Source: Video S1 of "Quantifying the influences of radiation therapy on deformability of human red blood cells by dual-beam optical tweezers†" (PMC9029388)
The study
The authors irradiate whole blood from two healthy women at 0, 2, 12 or 25 Gy, then pull on single red blood cells with two laser traps, without bead handles, and measure cell length to compare deformability.

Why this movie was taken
It is an example of the pulling experiment on one human red blood cell, seen from above in greyscale without any fluorescent marker. The dose given to this cell is not stated. In the method, two 1064 nm traps (30 mW each) are placed at the two ends of the cell, 5 µm apart, and switched on; one stays fixed while the other moves at 0.5 µm/s for 20 s. The beams are not labelled in the frames. The blue line with end squares and the number in µm are probably the software's longest cell diameter (maximum Feret diameter) in each frame. Recordings were made at 10 frames per second at room temperature, 70 nm per pixel; no clock is printed, and the file's playback timing is not stated.

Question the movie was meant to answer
How do the length and shape of a red blood cell behave over time during a run with one moving and one fixed trap?

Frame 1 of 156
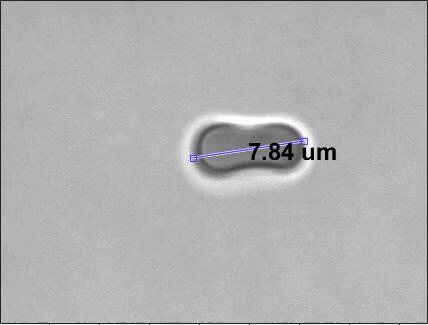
A human red blood cell is essentially a membrane bag of concentrated haemoglobin, with no nucleus and no internal cytoskeleton spanning it. Its lipid bilayer resists area change and bending, while the spectrin network beneath, anchored through ankyrin–band 3 and actin–protein 4.1 junctions, resists shear and stores elastic energy. Because the disc has more membrane than its volume needs, it can lengthen at almost constant area and spring back, as it must in capillaries narrower than itself. Haemoglobin raises the cell's refractive index above that of the medium, so the two traps can grip its ends directly. Moving one trap will test how far this membrane and skeleton extend before elastic recoil outweighs the optical pull.

The cell still looks close to its resting shape: its longest diameter reads 7.84 µm, about that of a normal discocyte, and its two rounded lobes joined by a shallow waist match a biconcave disc seen edge-on. Red cells in optical traps commonly turn on edge to put more of their volume in the beam, so trapping probably explains this pose, although the traps cannot be seen. The slightly fuller lobe at one end may reflect tilt or early trap loading. One frame cannot show whether tension has begun.

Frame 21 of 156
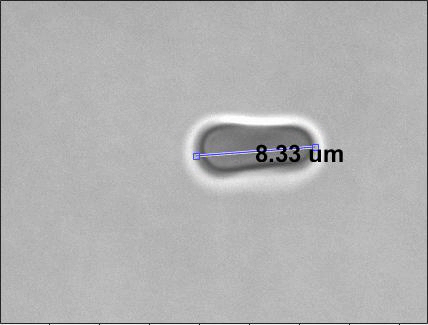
The red cell is now being stretched: its longest diameter rises steadily from 7.84 to 8.33 µm, about 6%, with no sign yet of slipping or recoil. The slimmer end advances about 0.7 µm while the fuller end trails by only about a third of that, so the moving trap probably holds the slimmer end. The small drag on the other end suggests that load passes through the cell and shifts it slightly within its softer, fixed grip.

The waist flattens on both sides, turning the dumbbell into a blunt rod. Probably the spectrin network is shearing, lengthening along the pull and narrowing across it, largely out of view along the optical axis. Fluid haemoglobin would redistribute as the dimples shallow, so the bilayer need not gain area. The cell body keeps its direction to within about a degree, so it already lies along the line of pull; the swings of the drawn diameter are only its end points sliding on the blunt ends. Some rolling or tilting could contribute to the changed outline, but the steady separation of the ends favours real extension.

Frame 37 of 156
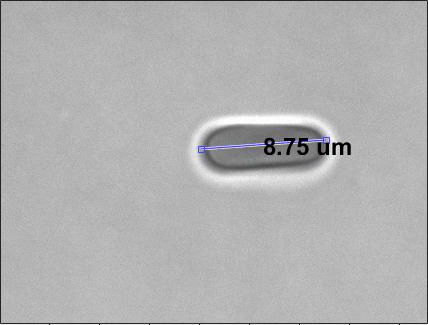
The red cell keeps yielding smoothly to the pull: its diameter climbs almost linearly from 8.33 to 8.75 µm, now about 12% above the first frame, with no plateau, slip or recoil. The spectrin network is probably still in its compliant range, its flexible tetramers extending along the pull while the bilayer follows at nearly constant area.

The waist has now almost vanished, leaving a near-straight-sided capsule. The fuller lobe slims by about a tenth while the middle hardly widens, so the two levels meet mainly because the lobe gives way; some haemoglobin has probably flowed from it into the former dimples as the disc narrows along the unseen optical axis. Rolling could add to this change of outline.

The leading end advances about 0.7 µm and the trailing end about 0.3 µm, roughly two-fifths rather than the earlier third. Rising elastic tension is probably drawing the trailing end further off its fixed trap's centre, so only part of the leading end's travel becomes cell extension.

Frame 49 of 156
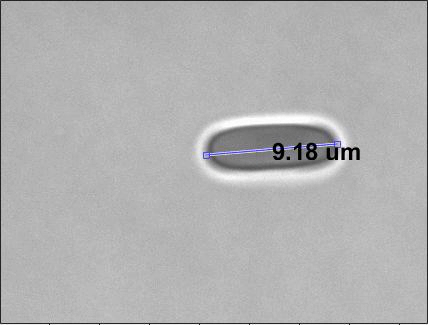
The red cell keeps lengthening under the pull, with its diameter rising from 8.75 to 9.18 µm, about 17% beyond the first frame. It never shortens or slips free, so its elastic resistance is still too weak to break the optical hold at either end. The quick early gain probably comes partly from a shift in where the software places the diameter; after that, extension is close to the earlier rate.

The leading end advances about 0.8 µm and the trailing end nearly 0.4 µm, close to half as far, in a steady creep through the whole interval. The trailing end has thus moved faster in each stretch so far, about 0.01, 0.02 and now 0.03 µm per frame. Mounting tension could be pulling it further off its trap, or the trap may grip less firmly as that end slims and slides past.

The flanks round into a sausage-like profile while the middle keeps its visible width and the trailing end narrows a little. Haemoglobin is probably still filling the former dimples while the disc narrows out of view. The more even halo suggests that some rolling or refocusing contributes to this outline.

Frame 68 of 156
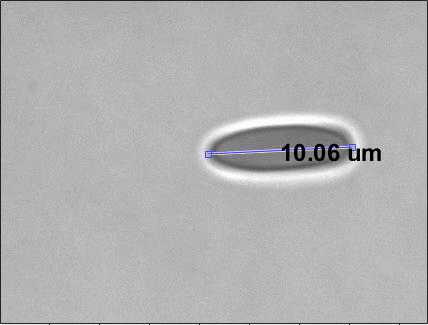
The red cell now stretches faster, with its diameter rising from 9.18 to 10.06 µm, about 28% beyond the first frame, roughly 0.046 µm per frame against 0.025 early on. The gain is nearly steady apart from flicker, with no slip or recoil, so the spectrin network shows no obvious stiffening limit yet.

The cell has probably not softened. The leading end advances about 1.1 µm while the trailing end follows by only about 0.15 µm, so nearly all the travel now becomes extension. The earlier trailing motion may therefore have been the cell sliding through its fixed trap until the rim was better gripped, rather than tension steadily pulling it away.

The trailing end tapers while the leading end stays blunter, as expected if pull concentrates at the gripped rim. The middle does not visibly narrow, so the cell is probably thinning along the unseen optical axis, though further rolling could also keep the outline broad.

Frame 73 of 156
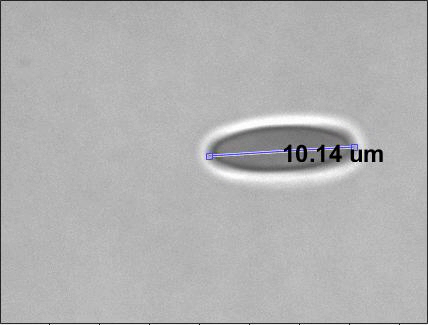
The red cell is still held under tension and lengthens only slightly, its diameter going from 10.06 to 10.14 µm, about 29% beyond the first frame. It hovers near 10.02 µm before edging up, and these steps are about one camera pixel, so the dip is not elastic recoil. The recent pace would have added about 0.23 µm, so extension may be slowing, but five frames are too few to establish that.

If the slowing is real, the spectrin network's elastic resistance may be starting to match the optical pull, with the leading end lagging behind its trap's centre. Membrane viscosity or a brief change in grip could also delay extension. The leading end moves only about 0.1 µm and the trailing end barely shifts, while the tapered outline and width hold. Neither end has visibly slipped free, so the next readings must separate a pause from a true limit.

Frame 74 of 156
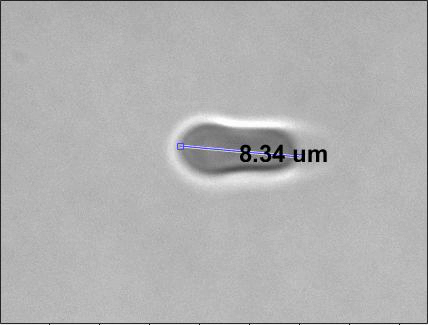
The red cell has come free at its leading end, probably out of the moving trap, and is recoiling toward the fixed one: its diameter falls from 10.14 to 8.34 µm in one frame, undoing about four-fifths of the extension. The leading end retreats about 3.8 µm, while the other end moves about 2 µm the same way, so the whole cell is pulled back as it shortens. Until now the leading end had kept within a few tenths of a micrometre of a steady 0.05 µm per frame, so the grip was lost abruptly rather than by visible creep. Elastic tension probably exceeded the optical grip. The trap itself cannot be seen, and in a similar set-up cells were let go on purpose by jumping one trap away [PMC4792142], so a deliberate release cannot be excluded.

The stretched spectrin network probably drives the shortening, while the fixed trap draws the cell's bulk toward its focus. The shallow waist and fuller fixed-end lobe return as haemoglobin redistributes. At the stated 10 frames per second, this fits the time constant of about 0.1 s reported for red cells after extension [PMC8303182]. The smeared halo at the freed end suggests movement during exposure, or tilt, so the remaining 6% excess length need not be permanent deformation.

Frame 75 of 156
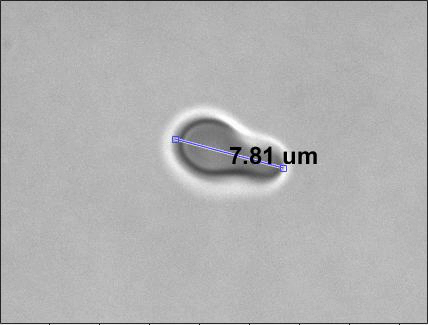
The red cell has now recovered its starting length, with its diameter falling from 8.34 to 7.81 µm against 7.84 µm in the first frame. This supports elastic recoil of the spectrin network and argues against a lasting stretch, although tilt could shorten the projected length. The shortening decelerates from 1.80 to 0.53 µm per frame, as expected when membrane viscosity and surrounding fluid damp a nearly spent elastic drive. The freed end's halo is sharp again, so motion blur probably explains much of its earlier smear.

The cell's shape and pose have not returned with its length. A large round lobe sits at the fixed-trap end, with a small lobe beyond a deeper, uneven waist, and the long axis swings about 10° further. The fixed trap is probably drawing in the haemoglobin-rich bulk and turning the disc now that the second trap no longer aligns it. Rotation of the biconcave disc and real uneven redistribution of haemoglobin cannot be separated in this view.

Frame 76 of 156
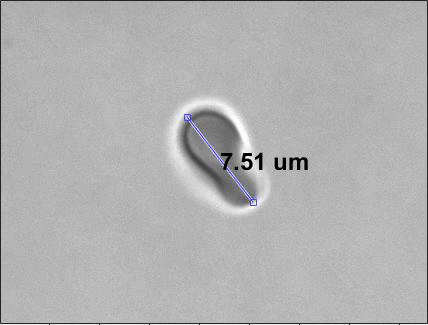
The red cell is now turning in its remaining hold more than it is recoiling. Its body swings roughly 40° in one frame, against about 10–20° before, and the tip of the small free lobe sweeps about 3 µm. The large lobe and the cell's centre each shift only about 0.5 µm, and the turn is centred between them, so the fixed trap probably holds the cell between its large lobe and its middle while the bulk is still being drawn in. With the second trap no longer holding the axis, the cell has lost what fixed its direction: calculations for an intact biconcave cell give an aligning torque about the optical axis with two beams but none with one [PMC9867239]. Uneven optical forces on the lopsided cell probably supply the torque here, though fluid motion left by the recoil could contribute.

The diameter falls from 7.81 to 7.51 µm, about 4% below the first frame. Viscous drag overwhelms inertia at this scale, so an elastic overshoot is unlikely; the cell is more likely tilting along the optical axis, as the free lobe's weaker edge on one side suggests. The earlier match to 7.84 µm is therefore weaker evidence of complete elastic recovery, because tilt may already have shortened that reading.

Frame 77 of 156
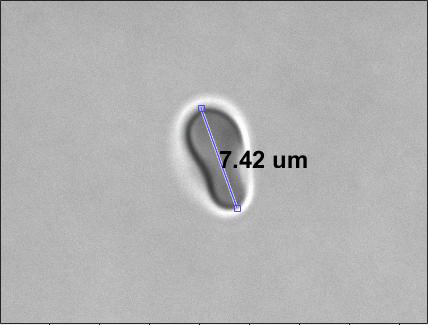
The red cell is still turning in its remaining hold, but more slowly: its long axis swings about 15–18° further the same way, against roughly 40° in the previous frame. The cell's centre now shifts by less than 0.1 µm and the large lobe by about 0.2 µm, so the turn is close to a rotation about the cell's own middle, as expected once the trap has drawn the bulk onto its focus. At this scale viscous drag stops motion as soon as the driving force does, so the slowing suggests that the torque is weakening, rather than that the cell is coasting to a halt. It could weaken because the cell nears a favoured orientation or because it has become centred.

The diameter slips from 7.51 to 7.42 µm, little more than a camera pixel, so the elastic recoil is probably almost spent. The free lobe's rim is clearer, so motion blur may explain part of its weak edge in the previous frame. Tilt remains likely because the two flanks still differ in contrast and the cell reads about 5% shorter than at the start. The lopsided dumbbell persists, with its bulk still in the larger lobe.

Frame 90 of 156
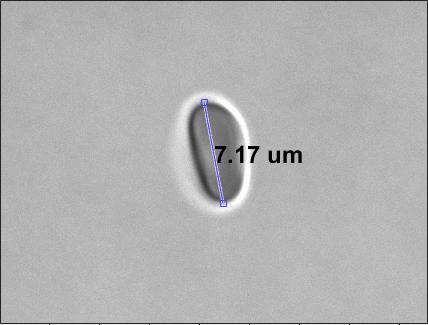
The red cell is settling into a stable pose in what is probably the remaining trap, with the turn nearly over. Its long axis swings only about 9° more in 13 frames, and its diameter falls from 7.42 to 7.14 µm within four. It then stays at 7.10–7.18 µm, a spread of about one camera pixel, so optical, elastic and drag forces have roughly balanced.

The waist fills out as the cell shortens, leaving a blunt oval with one nearly straight flank and one rounded. Because no pull is lengthening it, the disc is probably rolling or tilting to show more of its face, and the contrasting flanks fit this. The trap could instead be folding the membrane or gathering haemoglobin. Rolling may therefore also have contributed more to the waist loss during stretching than I allowed.

The lopsided dumbbell was transient, so it does not show lasting haemoglobin displacement. The length, about 9% below the first frame, likewise probably reflects pose rather than elastic overshoot.

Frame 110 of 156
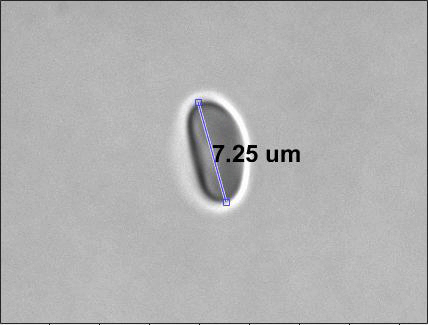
The red cell has reached a steady state in what is probably the remaining trap and neither recovers nor deforms further. Its diameter stays at 7.12–7.20 µm until it edges up to 7.22 and then 7.25 µm in the last two frames, a rise of about one camera pixel that comes as the software's end points slide along the blunt ends, so it is not renewed stretching. The cell body barely drifts or turns, which supports a continuing optical hold.

The leading end's earlier advance, roughly 3.5 µm over 72 frames, matches a 0.5 µm/s trap at 10 frames per second, so this interval probably lasts about 2 s. Red cells recover from extension with a time constant near 0.1 s, though slower components approaching 1 s are also reported [PMC8303182]. Unfinished recoil would in any case leave the cell too long, so it cannot explain why the cell remains about 8% shorter than at the start. The straight flank, rounded flank and uneven halo all persist, favouring a stable tilted pose, though trap-induced folding remains possible. Lasting membrane change cannot be judged from this projected length alone.

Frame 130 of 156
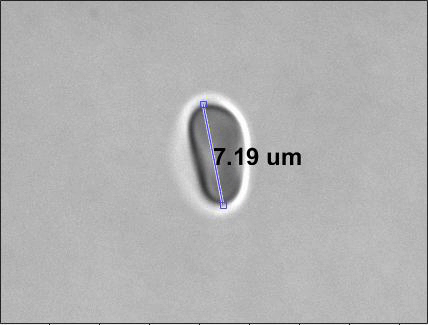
The red cell stays at rest in its one remaining hold, with no recapture, renewed stretching or slow creep. Its diameter wavers from 7.25 down to 7.11 µm and back to 7.19 µm, a range of about two camera pixels, and the earlier 7.25 µm reading does not persist. The body shifts by only about 0.2 µm, and the apparent few degrees of turn come mostly from the software's end points sliding on the blunt ends. The straight flank dips slightly inward and recovers, which could be a small thermal wobble or roll in the trap.

If the moving trap kept its programmed course, it should by now be several micrometres beyond the cell, too far to pull on it, which would explain the undisturbed equilibrium. Holding this length for about 40 frames, roughly 4 s at the stated rate, gives no sign of slow viscoelastic recovery. The cell's shortness, still about 8%, is therefore probably a matter of pose or trap-induced folding.

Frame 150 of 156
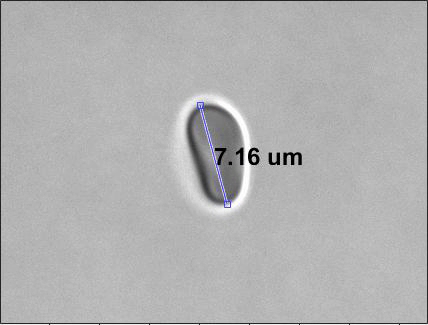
The red cell remains in the same equilibrium, with no recapture, creep or further recovery. Its diameter wavers between 7.13 and 7.23 µm, little more than one camera pixel, and ends at 7.16 µm, about 9% below the first frame. The body stays in place, and the small swings of the measured axis mostly follow the end points sliding along the blunt ends. The nearly straight flank dips inward slightly and relaxes again, probably as the cell rocks thermally in the remaining trap and shows more or less of a dimple or fold.

The cell has now held this length for about 60 frames, roughly 6 s at the stated recording rate, so any slow viscoelastic recovery is too small to see here. Its peak of 10.14 µm is best read as the length at which the optical grip failed, not as the limit of the membrane and spectrin network. A lasting change in the membrane still cannot be excluded in this pose.

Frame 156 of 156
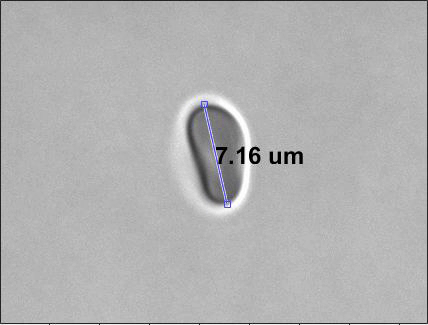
The red cell ends the movie at rest in its remaining hold: its diameter stays within 7.16–7.20 µm, less than one camera pixel, and closes at 7.16 µm, with the same straight and rounded flanks. It shows no recapture, creep or further recovery, so the balance between optical forces and the cell's elasticity still holds about 8 s after escape, if playback follows the stated 10 frames per second.

Over the whole run, the cell lengthened fairly smoothly by about 29% while held at both ends, lost one grip, shortened to its starting length within two frames, then turned and settled about 9% shorter. The rapid return points to a largely elastic membrane and spectrin network, damped by viscosity. The final shortness probably reflects pose or folding in one trap, so it is a poor measure of residual deformation. With the dose unstated and only one cell, nothing here reveals a radiation effect.

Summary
A red blood cell stretches because its spectrin network stores elastic energy while its bilayer, which has spare area, keeps nearly constant area. Times assume playback at the recorded 10 frames per second; the leading end's speed fits this.

From 0 to 7.2 s (frames 1–73), two unseen traps probably held the ends and drew the cell from 7.84 to 10.14 µm, about 29%. Its waist disappeared as the lobes slimmed and haemoglobin probably filled the dimples. Around 7.3 s (frame 74) the leading end came free, probably from the moving trap. The cell recoiled to 8.34 µm, then to 7.81 µm at 7.4 s, decelerating as expected when viscosity damps elastic recovery. A lopsided dumbbell, it was drawn onto its remaining hold, turned roughly 60° further, increasingly about its own middle, and settled by 8.9 s (frame 90). It then stayed near 7.1–7.25 µm until 15.5 s, as optical, elastic and drag forces balanced. That shortness probably reflects tilt or folding.

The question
The movie answers this partly. The cell's length rises fairly smoothly to a peak (frames 1–73), collapses to its starting value within two frames (74–75), falls further during turning (76–81) and then plateaus about 9% below the start (to 156). Its shape passes from dumbbell to capsule to tapered ellipse, back to a lopsided dumbbell, and finally to an asymmetric oval.

The projected length and sequence are clear. The traps, force and thickness are not visible, so trap roles are inferred, a deliberate release cannot be excluded, tilt confounds length, and the peak probably marks failed optical grip rather than the cell's limit. One cell of unstated dose reveals no radiation effect.

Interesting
First, the trailing end crept about 1 µm, ever faster, then almost stopped soon after frame 49, while extension rose from roughly 0.025 to 0.046 µm per frame. The freed cell's resting centre probably marks the fixed trap; it lies about 1.4 µm inside the trailing end at the start, as 5 µm trap spacing predicts, but only about 0.4 µm inside at the peak. The cell therefore probably slid until the trap gripped its rim, so early length may understate deformability. I am moderately confident; overlaying trap positions and measuring force would test this.

Second, the cell's middle kept its visible width during stretching while its lobes and trailing end slimmed, and its projected area still grew by about a tenth. It may have thinned along the optical axis, or rolled to show more of its face. I am unsure which; quantitative phase or holographic imaging could follow thickness and volume.

Third, the freed cell turned to lie steeply across the pulling direction and then held that direction to about 1° for 6 s. Calculations without polarisation leave an intact biconcave cell free to rotate about a single beam [PMC9867239], and I estimate that thermal motion alone would then turn it 10° or more in that time, so something probably confined it. A review cites work in which trapped red cells aligned with the laser's polarisation rather than folding [PMC13406642]; asymmetry, folding or a nearby surface could also act. Rotating the polarisation would test alignment; switching off the trap would show whether shape and length recover.

